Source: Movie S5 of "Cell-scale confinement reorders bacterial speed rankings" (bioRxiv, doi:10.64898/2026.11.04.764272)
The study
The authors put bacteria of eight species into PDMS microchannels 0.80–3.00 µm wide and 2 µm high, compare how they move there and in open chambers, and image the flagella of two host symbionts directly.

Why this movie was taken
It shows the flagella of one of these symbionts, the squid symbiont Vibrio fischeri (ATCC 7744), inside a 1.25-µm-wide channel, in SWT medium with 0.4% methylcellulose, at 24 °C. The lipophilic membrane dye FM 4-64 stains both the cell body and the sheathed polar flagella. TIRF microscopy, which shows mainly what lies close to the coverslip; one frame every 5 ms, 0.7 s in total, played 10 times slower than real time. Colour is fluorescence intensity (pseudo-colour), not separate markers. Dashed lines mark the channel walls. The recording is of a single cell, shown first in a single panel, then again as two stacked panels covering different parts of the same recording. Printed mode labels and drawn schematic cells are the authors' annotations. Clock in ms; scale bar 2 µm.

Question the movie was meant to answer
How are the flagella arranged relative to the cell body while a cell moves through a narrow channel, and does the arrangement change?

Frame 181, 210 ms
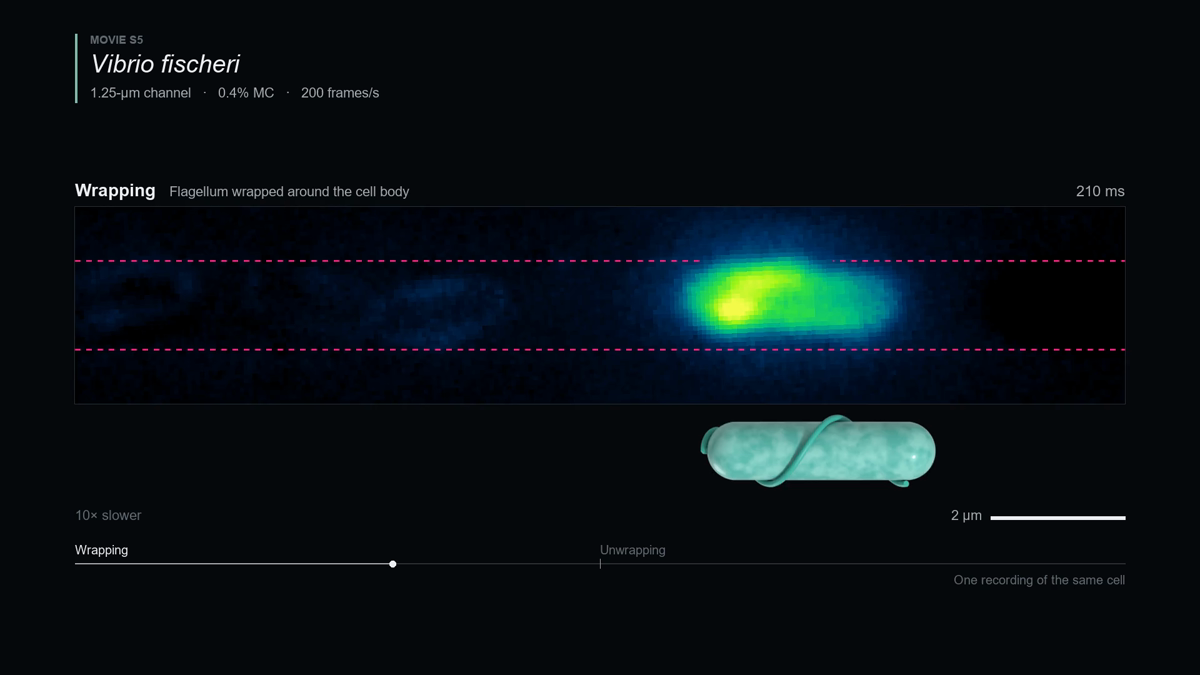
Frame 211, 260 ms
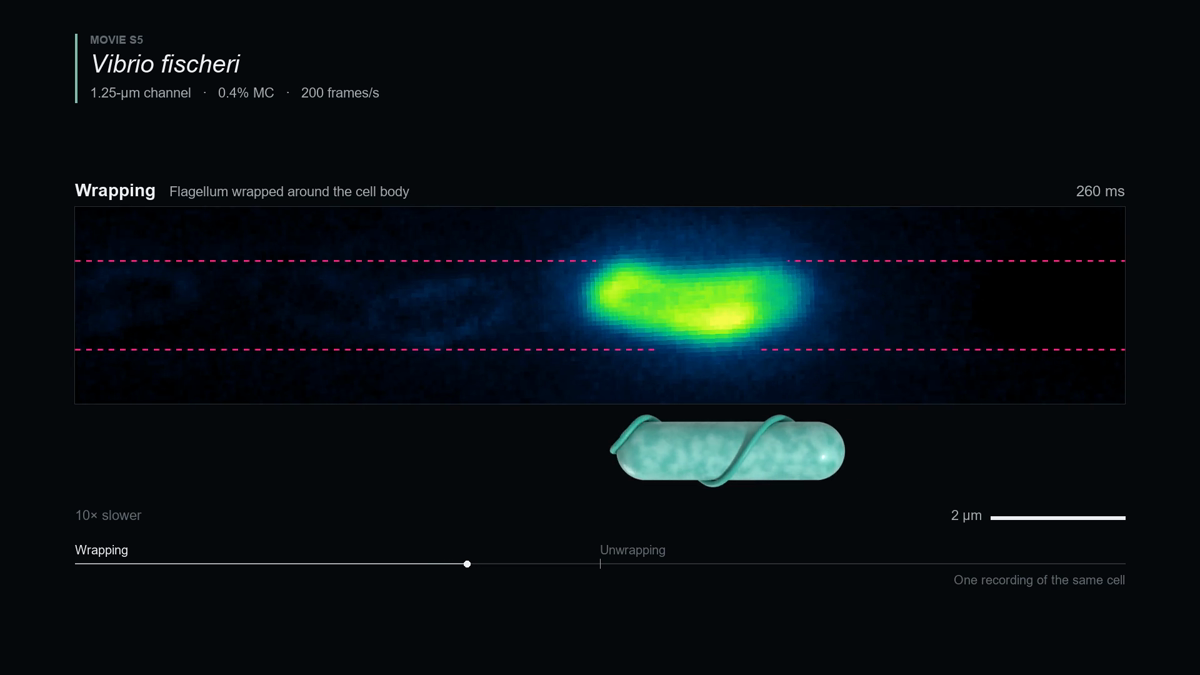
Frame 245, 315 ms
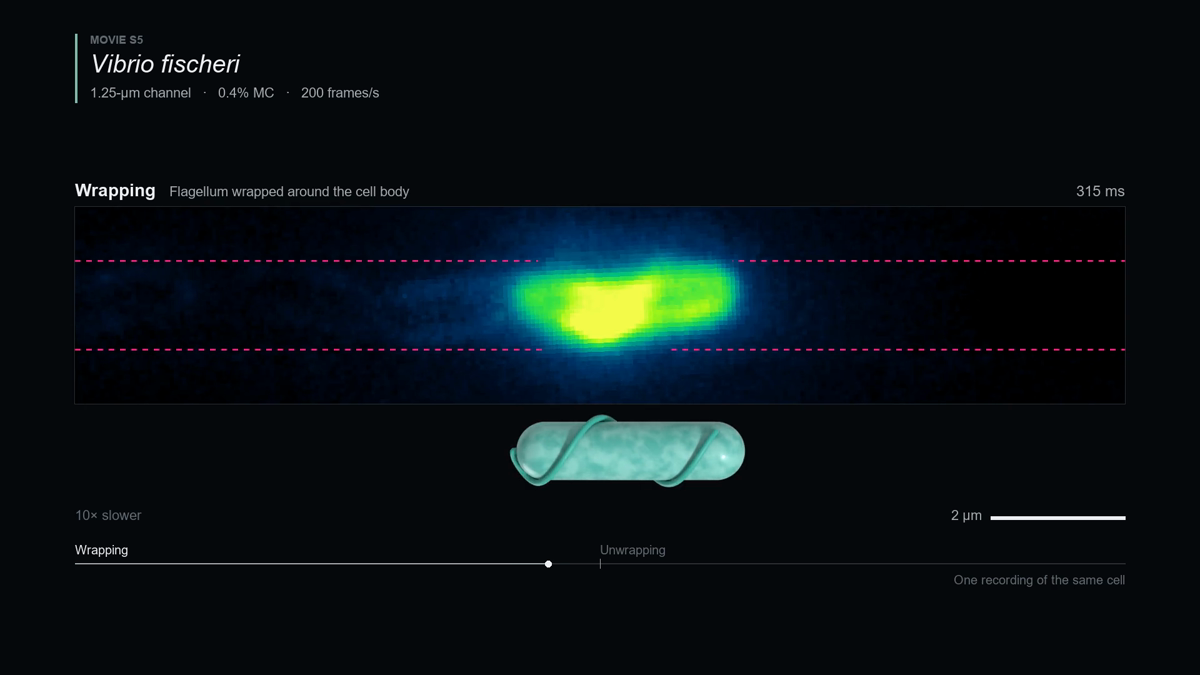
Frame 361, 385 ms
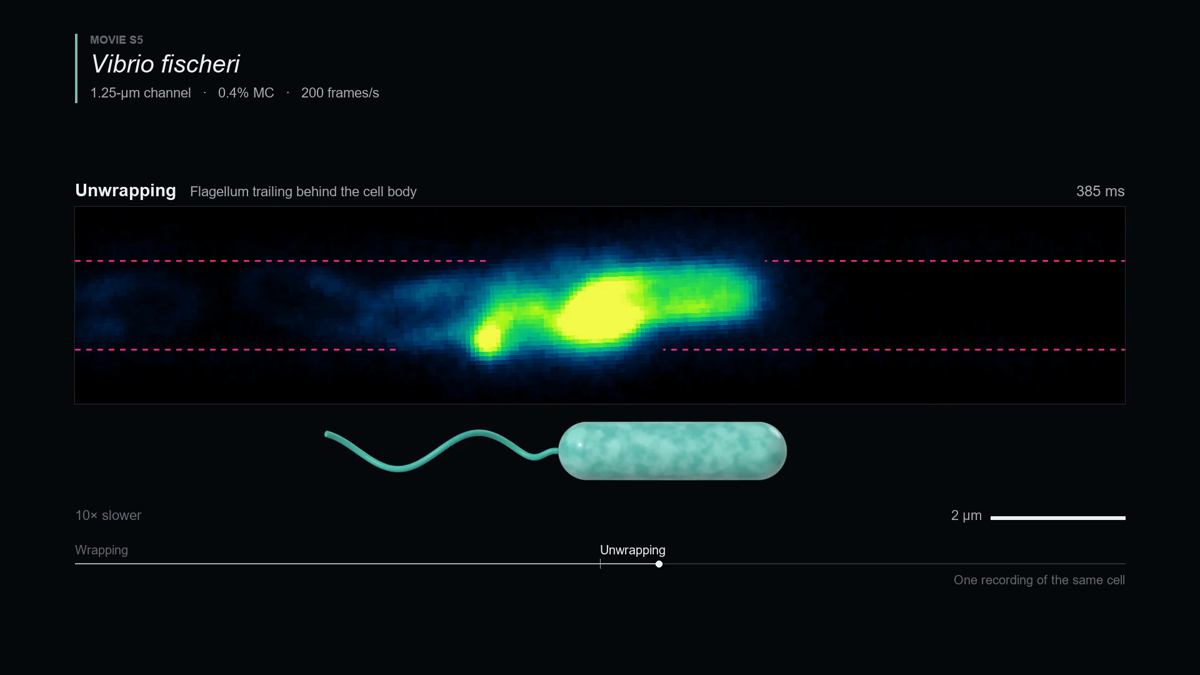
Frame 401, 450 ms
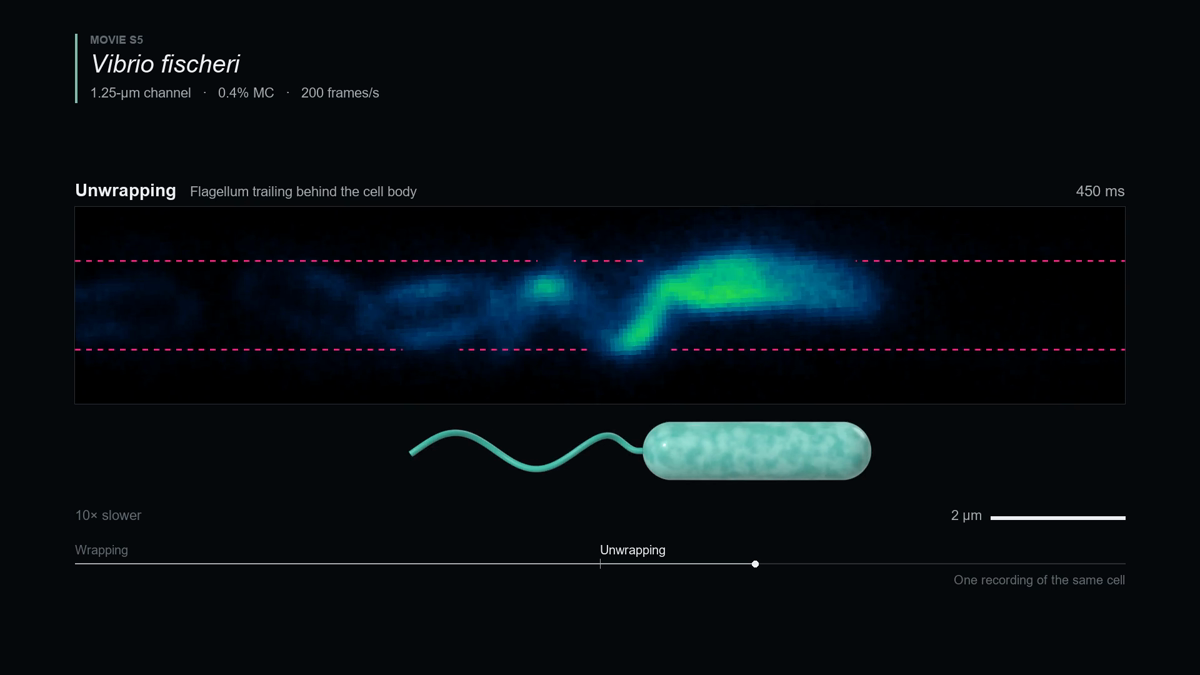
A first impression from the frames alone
Rotation and advance nearly stop for about 25 ms at an obstacle, then the tuft unwraps and the cell backs out. Seen: the cell brakes within a fraction of a micrometre of an unmoving bystander. It holds one sagging pose with fixed FM 4-64 bands from about 310 to 335 ms, and a stained process then appears at the pole that had been leading. Inference: load from contact or squeezed fluid may stall the motors and favour reversal, so the wrapped-to-trailing switch could act as an escape response in a blocked passage. The background asks whether the arrangement changes, not what triggers the change. A spontaneous switch at that spot would look the same.

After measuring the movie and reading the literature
Wrapped bacterium halts at neighbour, then unwraps backward
In one recording, a squid-symbiont bacterium swimming with its flagella wrapped round its body stopped moving and turning for about 70 milliseconds beside a motionless cell in a narrow channel, let its flagella out behind it and swam back, but nothing shows that the neighbour caused the switch.

First, what cannot be shown. The claim that an obstacle made this cell unwrap needs many flagellar switches with and without obstacles. The paper's films hold one V. fischeri switch, so that test cannot be run. The nearest available check came out against a need for obstacles: in Movie S2, 15 of 19 reversals by four V. fischeri cells lay more than 3 um from any detected static object. For the one cell in a 1.25-um channel, 3 of 7 reversals were within 3 um, against 33% of its moving time there, so no excess. Static cells are partly subtracted in that film, so this check is weak.

What is seen, in one cell, is clear. I used the printed clock, because the film holds the 350-ms image and then changes brightness scale. The wrapped cell swam at 25-29 um/s until 290 ms, 13 um/s until 310 ms, then stopped. Its body and bands stopped turning too. With clipped pixels removed and each frame pair best aligned, similarity never exceeded 0.85 during the run but was 0.945-0.984 at 315-350 ms and 0.89-0.96 at 355-385 ms. The halt thus lasted about 60-75 ms, not 25. In its second half the tuft came off the pole that had been leading, and the cell then left with the tuft behind. The drawn cell goes on turning and should be ignored.

The neighbour's end and the stopped tip coincide to about 0.2 um, within blur, and the neighbour was not displaced lastingly. A blocked path is plausible. Cause, load and motor state are untested. A random reversal would fall in a given 40-ms window about 3% of the time, which favours a trigger, but the estimate is post hoc on a selected film.

The ordinary reading is a motor pause that belongs to the switch. Modelling of tufted cells finds that a pause eases the change from wrapped to pushing (PMC9021275), and rotation stops are known in Pseudomonas putida. V. fischeri reverses about 0.75 times per second at this width.

The paper reports the switch (legend, Fig. 5a) but not the halt or the neighbour. Escape from traps by reversal is known in agar. What is left as new is a single 5-ms view of the pause in V. fischeri in a channel. A V. fischeri paper on confinement and escape, PMC9300662, could not be opened, so even that is provisional.

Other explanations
(1) Contact or squeezed fluid stalls the cell and load promotes the switch. 1 of 1 event is compatible. For: braking over the last ~0.5 um, stop at the bystander edge, turning stops too. Against: 15 of 19 S2 reversals occur away from detected objects; in the one channel with an occupancy control, 3 of 7 reversals were within 3 um versus 33% of moving time (43% of all time), no excess; a powered wrapped helix could keep turning in place; viscous load is reported to inhibit switching in E. coli (PMC8440544, abstract only). 0.15.
(2) The bystander blocks the body and an independent switch follows by chance. For: needs no sensing. Against: two coincidences. 0.10.
(3) The cell is caught on the coverslip or wall. For: it brightens strongly on approach (could be illumination). Against: it leaves freely. 0.06.
(4) Editing or display artefact. The 350-ms hold and scale change are real, but the stall starts before them with running clock and independent noise. 0.02.

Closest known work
Nearest opened: PMC9021275 (passages): model of lophotrichous cells; pauses occur between modes, a pause eases wrapped-to-push switching, and without it the switch may fail. Same: pause before unwrapping. New here: one direct 5-ms view of such a pause in V. fischeri, in a channel, beside a bystander.
PMC5711944 (opened, passages): P. putida push/pull/wrap, rotation stops, wrapped-to-pushing transitions; no channel, other species.
PMC12820085 (opened, passages): C. insecticola in one-micrometre passages alternates wrapped and unwrapped on motor reversal; V. fischeri moves there too; no V. fischeri flagellar switch at an obstacle in the passages read.
PMC12205082 (opened, passages): P. putida in agar frees itself from traps, often by reversal, attributed to active turning with bundle rearrangement. Closest to the escape idea.
PMC5703839 (opened, passages): bacteria in agar dead ends; motor-driven reversal with the body at rest.
PMC8092623 (opened, passages): V. fischeri makes many U-turns in channels; no flagellar timing in the passages read.
Abstracts only: PMC7326100, PMC13188907, PMC8440544.
Not openable: PMC9300662 (V. fischeri, confinement and escape response; known by title only). Refs 31 and 32 not read. Either could already hold this result.

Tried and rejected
Rotation rate: y-centroid gave 68 Hz front/mid and 35 Hz rear, too near the 100-Hz limit, so no rate is claimed. Two-component phase analysis gave inconsistent steps in the run; only pose similarity is used. First tracking paired wrong frames and was redone. Bystander pushed: rejected. S2 limits: fully static cells are partly removed by background subtraction, the 99-um trace may be residual, 83-ms sampling, cell length not resolved, and only the 1.25-um mover has an occupancy control; distances are to detected objects only. Missing test, cannot be run here: pause length and switching rate in obstacle-free V. fischeri switches.

